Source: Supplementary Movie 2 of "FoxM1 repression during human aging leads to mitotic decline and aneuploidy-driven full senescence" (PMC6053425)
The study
The authors compare cell division in primary human dermal fibroblasts from healthy male donors, from newborn to over 80 years old, and in progeria fibroblasts. Cells are kept at low passage.

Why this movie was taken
It belongs to a set of high-resolution films of single dividing fibroblasts from newborn and elderly donors. This cell comes from an 87-year-old donor, with no drug treatment mentioned. It carries lentiviral, doxycycline-induced H2B-GFP (green, marks chromosomes/DNA) and α-tubulin-mCherry (red, marks microtubules and also unassembled tubulin in the cytoplasm). Single panel. Spinning-disk confocal, 60x objective; each frame is a maximum projection of z-planes 0.8-1.0 µm apart covering the whole mitotic cell, so depth is flattened. One frame every 90 s. The printed clock is min:s, from an oddly printed "00:0-180" (apparently 180 s before time zero) to 57:00; what defines time zero is not stated. Some frames in the file are repeats. No scale bar is visible in the frames supplied.

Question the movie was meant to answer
How do the chromosomes and the spindle behave as this cell divides, and how long does each stage take?

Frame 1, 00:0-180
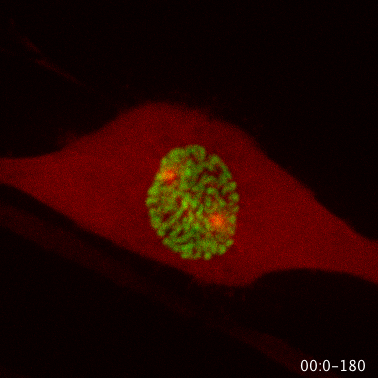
This dermal fibroblast from an 87-year-old donor is in late prophase, preparing to share its duplicated chromosomes between two daughters. Normally, two centrosomes organise a bipolar spindle. Once the nuclear envelope breaks down, microtubules capture the kinetochores and bring the chromosomes to the equator. The spindle checkpoint delays anaphase until kinetochores are attached; sister chromatids then separate and the cell cleaves. The film times these steps and tests whether an old donor's cell performs them promptly and accurately, since weak mitotic control could produce aneuploidy.

H2B-GFP shows chromatin already condensed into distinct threads, many lying along the rim of a smooth oval, so the nucleus still holds its shape. The envelope is probably intact or only just failing: tubulin looks sparse in the gaps between threads, although the projection overlays cytoplasm above and below the nucleus. α-Tubulin-mCherry concentrates in two foci, the duplicated centrosomes with their short asters. They have already moved well apart but still overlie the nucleus in projection, so they could lie on its upper or lower surface. Elsewhere tubulin is diffuse, without an evident interphase array, suggesting that much of it is unassembled and available for the spindle. The cell keeps its two long extensions and has not fully rounded.

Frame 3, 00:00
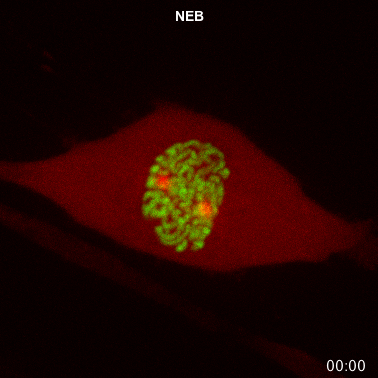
The nuclear envelope has become permeable, opening prometaphase: the chromosomes lose their container and microtubules gain access to kinetochores. α-Tubulin-mCherry reports this directly: pockets inside the nucleus that held about a quarter less signal than the cytoplasm at the two earlier time points have filled by 00:00. The authors mark this frame NEB, so the clock counts from breakdown. H2B-GFP agrees: the smooth oval first dents beside one centrosome 90 s earlier, then becomes irregular, with a second notch on the opposite flank and thicker, more distinct chromosomes. In other cells, dynein pulls on the envelope along astral microtubules, folding it near centrosomes and helping to tear it after phosphorylation has loosened the pores and lamina. The first dent fits that, but neither dynein nor lamina is labelled.

The two α-tubulin foci remain compact, with no spindle fibres resolved between them. Their spacing falls by about a quarter over the 3 min, starting before tubulin enters. Their axis may be tilting in depth, or they may really approach: in other human cells, forces opposing kinesin-5 push prophase centrosomes toward the middle of the nucleus (PMC7262599). One of the cell's long extensions has narrowed and dimmed, suggesting that adhesion is loosening and mitotic rounding has begun.

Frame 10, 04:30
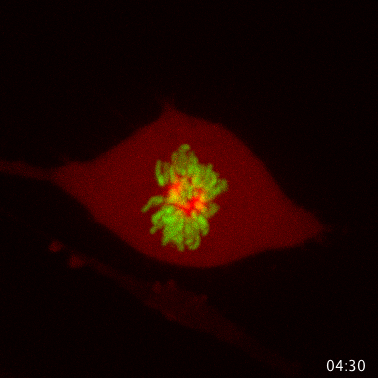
The cell is now in prometaphase: its centrosomes are building a spindle through the space the nucleus held, and the chromosomes are arranging themselves around it. α-Tubulin-mCherry shows the first spindle microtubules at 01:30 as a curved band joining the two centrosomes, with a tubulin-filled gap beside one of them, while the chromosomes still keep a rough oval. By 03:00 they form a rosette, with arms radiating outward and bright tubulin at its centre. That order suggests microtubules penetrate first and then reorganise the chromosomes within about 90 s; little changes afterwards except denser central tubulin.

In other human cells, kinetochores in such a rosette are drawn onto the sides of spindle microtubules by dynein, which aids later alignment, while chromokinesins push the arms outward (PMC5832872). That probably applies here, though kinetochores are unlabelled. The poles now lie only about half as far apart as at breakdown. Because the chromosomes encircle them, a spindle axis tilted in depth is a good explanation, although real shortening remains possible. No metaphase plate has formed.

Rounding continues: one extension has withdrawn toward the body and the other has thinned to a strand, probably still adherent.

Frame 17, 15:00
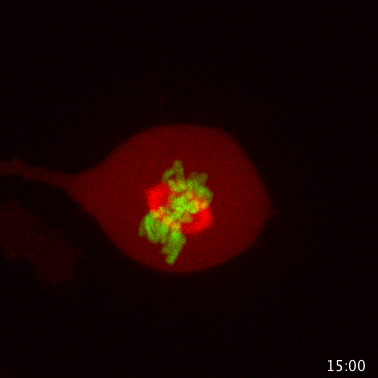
The spindle has become clearly bipolar and the chromosomes are congressing between its poles, though the cell is still in prometaphase or viewing an unfinished plate obliquely. Two dense α-tubulin masses, at first enclosed by the chromosome rosette, move apart mainly between 07:30 and 12:00 and now flank it at roughly twice their earlier spacing. H2B-GFP meanwhile gathers into an irregular, broad band across the spindle. The arrangement then changes little until 15:00.

Kinesin-5 sliding of antiparallel microtubules probably helps push the poles apart, while kinetochore attachments and motors centre the chromosomes. Rotation of a tilted spindle toward the image plane would also separate the poles in projection and narrow the ring, so this supports the earlier tilt explanation without excluding real elongation. No sister separation is visible; the checkpoint is probably still active, but it is not labelled.

Rounding has advanced: one flank has withdrawn, leaving faint threads that are probably retraction fibres, while the opposite extension still tethers the cell.

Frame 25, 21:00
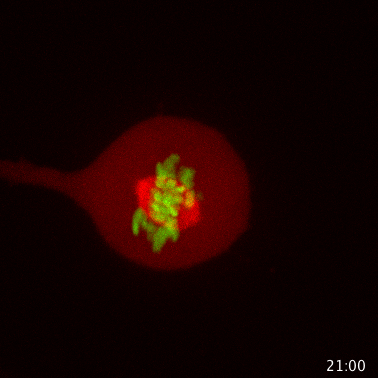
Most chromosomes are gathering into a plate, probably as they biorient, but a few lag, so the cell stays in prometaphase 21 min after envelope breakdown. H2B-GFP forms a more compact band between the two α-tubulin masses, whose spacing changes little. By 16:30 one chromosome stands apart beside the pole farther from the tether, and the authors mark it as misaligned at 18:00. By 21:00 it is no longer separate there and has probably joined the band, though the film skips 19:30, so the move itself is not seen, and overlap in projection could hide it. Other chromosomes still lie off the plate: one outside the tether-side pole, and a small one near the opposite pole.

Such chromosomes are probably attached to one pole or from the side, awaiting CENP-E transport or Aurora B correction. Their unattached kinetochores would keep the checkpoint active, consistent with the absence of sister separation.

The free flank has rounded and lost most of its retraction threads, and the body has shifted toward the remaining, now thicker tether, probably because that adhesion still holds tension.

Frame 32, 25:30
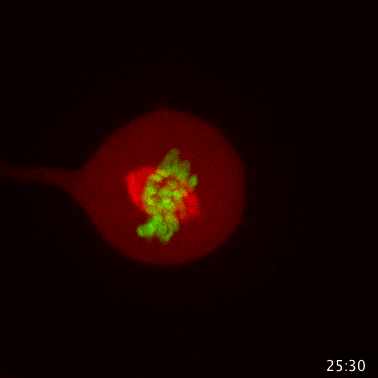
The cell is still in prometaphase, but its stragglers are reaching the plate one by one, so congression is slow rather than blocked. A chromosome separates from the main group beside the tether-side pole at 22:30, where the authors mark it as misaligned. It lies nearer the band at 24:00 and is no longer distinct there by 25:30. The chromosome outside the same pole persists longer, then draws in against the end of the band. At least one small chromosome still protrudes on the opposite pole's side, so alignment is incomplete.

This pole-to-equator movement fits CENP-E transport along spindle microtubules, followed by biorientation, though attachments are not visible. Late arrivals would keep the checkpoint active, consistent with no sister separation at 25:30.

H2B-GFP now outlines a partly open ring with tubulin inside, suggesting that the plate is viewed obliquely. The poles lie slightly farther apart, through modest elongation or further rotation. The tether has thinned as rounding continues.

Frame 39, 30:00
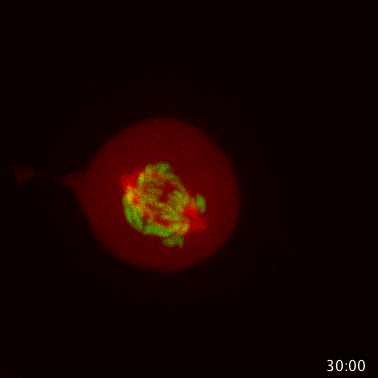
The fibroblast enters anaphase: sister chromatids separate and move toward opposite poles, about 28.5 min after envelope breakdown. At 27:00 a whole, elongated chromosome stands clear of the plate beside the pole farther from the tether. By 28:30, which the authors mark as anaphase onset, it has drawn in against a compact but uneven plate. Within the next 90 s the H2B-GFP mass opens into two groups, so disjunction is quick after slow congression. Probably the last attachments silenced the checkpoint, letting APC/C trigger securin and cyclin B destruction and separase cut cohesin; none of these is labelled.

The spindle itself lengthens by about a quarter in those 90 s, so pole separation already carries the chromosomes alongside any chromosome-to-pole movement; the tilted view does not allow their shares to be separated. Segregation is not yet clean: chromatin still spans the gap along the spindle's flanks, as trailing arms, lagging chromatids or overlap from the tilted view. One chromosome lies apart beside the far pole, close to where the last one joined the plate. It is probably a leading sister of that chromosome, though one that never aligned securely remains possible.

The tether has thinned to a broken, beaded remnant, so rounding continues.

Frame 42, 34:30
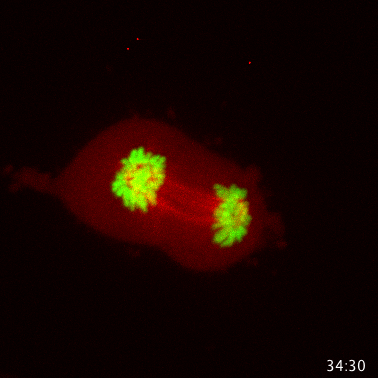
The cell completes a compact chromosome segregation, lengthens its spindle and begins cytokinesis, about 6 min after anaphase onset. By 31:30 H2B-GFP forms two separate sets with arms trailing toward the midzone and no chromatin evident between them, so the flank chromatin at 30:00 was probably trailing arms or overlap. The chromosome beside the far pole is now next to that set, with no obvious straggler left, although this cannot verify chromosome counts.

Polar α-tubulin then fades as faint parallel bundles persist between the sets. Kinetochore fibres have probably shortened, while sliding of midzone microtubules and cortical pulling drive anaphase B. The sets keep separating to 34:30, and the one nearer the tether turns face-on as a rosette, so projection may underestimate the distance.

The cell elongates by 33:00 and indents at its equator by 34:30, more deeply on one flank. Midzone signals probably activate RhoA and actomyosin there. Bleb-like protrusions near the far pole suggest that the cortex is softening or under pressure, and the tether remnant widens.

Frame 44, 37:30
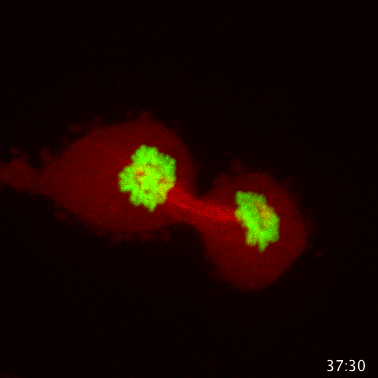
The fibroblast is in late anaphase to early telophase and its furrow is closing quickly, 9 min after anaphase onset. The furrow cuts in from both flanks, the shallower side catching up by 36:00, and most of the narrowing follows in the next 90 s, leaving a short neck. An actomyosin ring under RhoA control probably drives this, though neither is labelled. As the neck narrows, the separate α-tubulin midzone bundles are gathered into one denser, slightly bent bundle. Antiparallel crosslinkers such as PRC1 probably stabilise it; no midbody is resolved yet.

The chromosome sets move apart mainly before 36:00, so spindle elongation is slowing. Their arms draw in and outlines become smoother, suggesting compaction before nuclear reassembly. H2B-GFP shows no chromatin in the neck, so the furrow appears to close without a bridge.

Large blebs swell at the far pole at 36:00 and are mostly gone by 37:30, probably releasing cytoplasmic pressure as the furrow contracts. The tether remnant thickens, perhaps beginning re-spreading.

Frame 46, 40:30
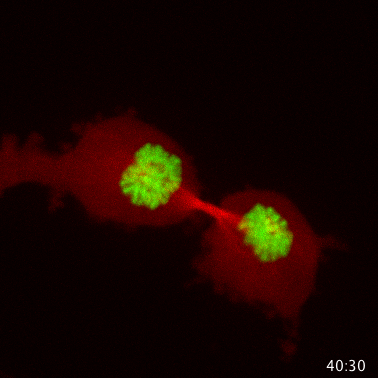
The fibroblast is now in telophase, and its furrow has reduced the link between daughters to a thin intercellular bridge 12 min after anaphase onset. Most narrowing is done by 39:00. α-Tubulin-mCherry brightens as the ring packs midzone microtubules into one dense bundle, which straightens by 40:30. Fainter fibres splay from it into the far daughter. No distinct midbody gap is resolved and the cells remain joined, so abscission has not occurred.

The far chromosome set appears as a narrow bar at 39:00, then as a broad disc at 40:30. Such a fast change fits tilting of a flattened plate, rather than decondensation. Both sets become more rounded but stay lumpy; envelope reassembly is probably under way, though unlabelled. A small chromatin tip faces the bridge, but none visibly enters it.

Both daughters begin re-spreading: the tether broadens with lobed edges, and the far daughter extends new protrusions, probably through renewed Rac-driven actin assembly and adhesion. Their movement may also help separate the chromosome sets slightly further.

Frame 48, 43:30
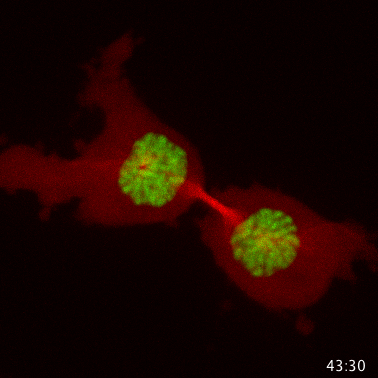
The daughters are rebuilding interphase nuclei and re-spreading, 15 min after anaphase onset. Both H2B-GFP masses broaden and dim, becoming rounder while chromosome arms remain distinct. The far one gains most, much of it by 42:00. Early decondensation and nuclear swelling, through import across a re-forming envelope, probably explain this, but further flattening or tilting toward face-on could contribute; the envelope is unlabelled.

Spreading is rapid and directional. By 42:00 the far daughter sends a thin process along the path of the extension its mother withdrew early in prometaphase, and by 43:30 it widens into a broad lobe while the lower tail withdraws. Retraction fibres or adhesions left there may guide it. The tether-side daughter does something different: between 42:00 and 43:30 it pushes out a large new arm from its flank, to one side of the tether, over ground that its mother's body had mostly not covered. Rac-driven actin probably powers both. Faint α-tubulin streaks run toward the tether and the far lobe, suggesting that interphase microtubules are regrowing into them.

The bridge thins further and its tubulin bundle persists unbroken, splaying toward each nucleus. No chromatin lies in it, and abscission has not occurred. The nuclei hardly separate further, so spindle elongation has essentially ended.

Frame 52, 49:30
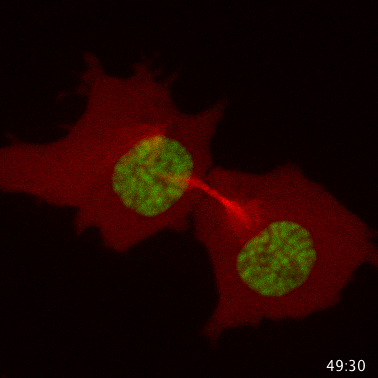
Both daughters are moving from telophase into early G1, rebuilding round nuclei 21 min after anaphase onset. H2B-GFP masses enlarge and dim throughout. Distinct chromosome arms give way to mottled chromatin with smooth outlines, mainly from 46:30 to 48:00. Decondensation and import-driven swelling inside a resealed envelope probably explain this, although flattening as the cells spread may add area. Tubulin supports resealing: its signal over both nuclei, well above the surrounding cytoplasm at 43:30, falls to slightly below it by 49:30, as spindle remnants clear and the re-formed nucleus probably keeps tubulin out. The tubulin-filled hole in the tether-side nucleus also closes. No separate chromatin body or bridge is visible, so the late-aligning chromosomes left no obvious micronucleus.

In the tether-side daughter, tubulin shifts from over the nucleus to a focus at its rim, with faint fibres radiating by 49:30, probably the centrosome rebuilding an interphase array.

The far nucleus backs away from the intact bridge, whose microtubules splay into the gap. Because the bundle barely lengthens, this looks more like nuclear repositioning during spreading than renewed spindle elongation. Both daughters broaden and extend new pointed protrusions, probably as adhesions mature; abscission is not visible.

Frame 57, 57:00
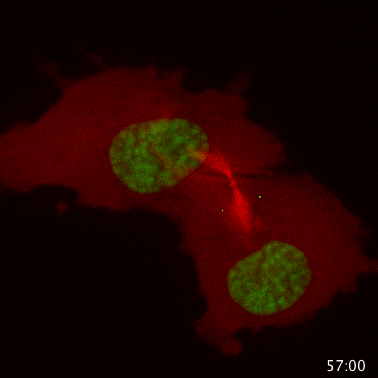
The daughters continue into early G1, spreading until their margins meet while staying joined, 28.5 min after anaphase onset. The tether-side daughter fills in between its pointed protrusions, with a broad lobe advancing toward its sister mainly after 54:00, probably by Rac-driven actin. The clefts beside the bridge close to a dark seam, through contact or overlap rather than cell fusion.

The α-tubulin bundle stays unbroken and bends near the tether-side nucleus, probably as spreading shifts the daughters around it. Abscission is not seen; in other human cells it often takes an hour or more. The centrosomal focus becomes fainter, possibly as tubulin disperses into an interphase array.

Both nuclei now stand out as areas with about a quarter less tubulin signal than their surroundings, as expected once a sealed envelope excludes tubulin, though thinning cytoplasm may add to it. H2B-GFP dims and the tether-side nucleus lengthens into an oval, fitting continued decondensation and flattening. The two specks appear only in the last frame and look like detector noise, not micronuclei.

This cell thus took 28.5 min from envelope breakdown to marked anaphase onset, with late congression but no visible missegregation. A newborn-donor cell filmed the same way held a tight plate at 19:30 and had separated sisters at 21:00, so this cell was slower; one cell of each age cannot show that age is the cause.

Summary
A dividing fibroblast must attach every sister chromatid pair to opposite poles before cutting their cohesion, then cleave between the separated sets. This cell entered the movie in late prophase, with condensed chromosomes and two separated centrosomes. At 00:00 tubulin had entered the nucleus, showing envelope breakdown, and the chromosomes formed a rosette around dense tubulin by 03:00. The spindle became clearly bipolar in projection between 07:30 and 12:00, and the chromosomes gathered toward a plate. Stragglers joined one by one, the last near 28:30, marked as anaphase onset, probably as the checkpoint was satisfied. Sisters were separating at 30:00 and formed two distinct sets by 31:30. The spindle elongated, the furrow appeared by 34:30, and a thin microtubule-filled bridge remained by 39:00–40:30. The cell kept rounding until anaphase began, and its daughters re-spread from about 40:30. Nuclei became smooth between 46:30 and 48:00, then kept decondensing while tubulin became depleted over them, as expected behind a resealed envelope. At 57:00 the daughters were well spread but still joined.

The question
The movie answers clearly for the main stages of this one cell. Breakdown to anaphase took 28.5 min (00:00 to 28:30), anaphase onset to furrowing about 6 min (34:30), and to a thin bridge about 10.5–12 min (39:00–40:30), within the 90 s sampling. Congression was the slow step, with misaligned chromosomes marked at 18:00 and 22:30 and another off the plate at 27:00. Prometaphase and metaphase cannot be separated cleanly because the tilted plate assembled late, and the film omits 19:30. Segregation looked clean from 31:30, without an evident bridge or micronucleus, but chromosome counts are unknown. Abscission fell outside the movie.

The companion newborn cell had a tight plate by 19:30 and separated sisters at 21:00. Judged by the same signs, first tubulin entry to first visible sister separation, it took about 19.5 min against 30 min here. Two other films of 87-year-old donor cells mark anaphase at 24:00 and 34:30. That direction fits slower mitosis with age, but one newborn cell and a few chosen old ones cannot establish it.

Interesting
First, the poles drew closer, beginning before breakdown, and separated again between 07:30 and 12:00. This could be real spindle shortening, which might favour faulty attachments, or tilt in depth. The newborn cell also passes through a compact rosette before its poles spread, so the pattern is not peculiar to the old donor. I favour tilt, with moderate confidence; pole-to-pole distances measured in the original z-stacks would decide.

Second, one chromosome lay beside the far pole at 30:00, just after anaphase onset, then next to that set at 31:30. It could be a leading sister, or a chromosome whose two sisters went to one daughter, giving hidden aneuploidy. It lies near the last chromosome to align and carries roughly half its H2B-GFP signal, which favours a single sister, although projection makes such sums rough. Confidence in missegregation is low; labelled kinetochores or chromosome-specific FISH on the daughters would test it.

Third, the daughters re-spread differently. The far daughter's first long process, at 42:00, retraces the extension its mother had withdrawn early in prometaphase, and the other daughter widens the surviving tether. Adhesion memory, through retained integrins or retraction fibres, may guide both. But the tether-side daughter's large arm, between 42:00 and 43:30, leaves from its flank, mostly outside the mother's earlier outline, so old adhesion sites cannot be the only guide. The locations are clear, the mechanism only probable; imaging labelled integrins and actin, or cutting the retraction fibres by laser, would test it.

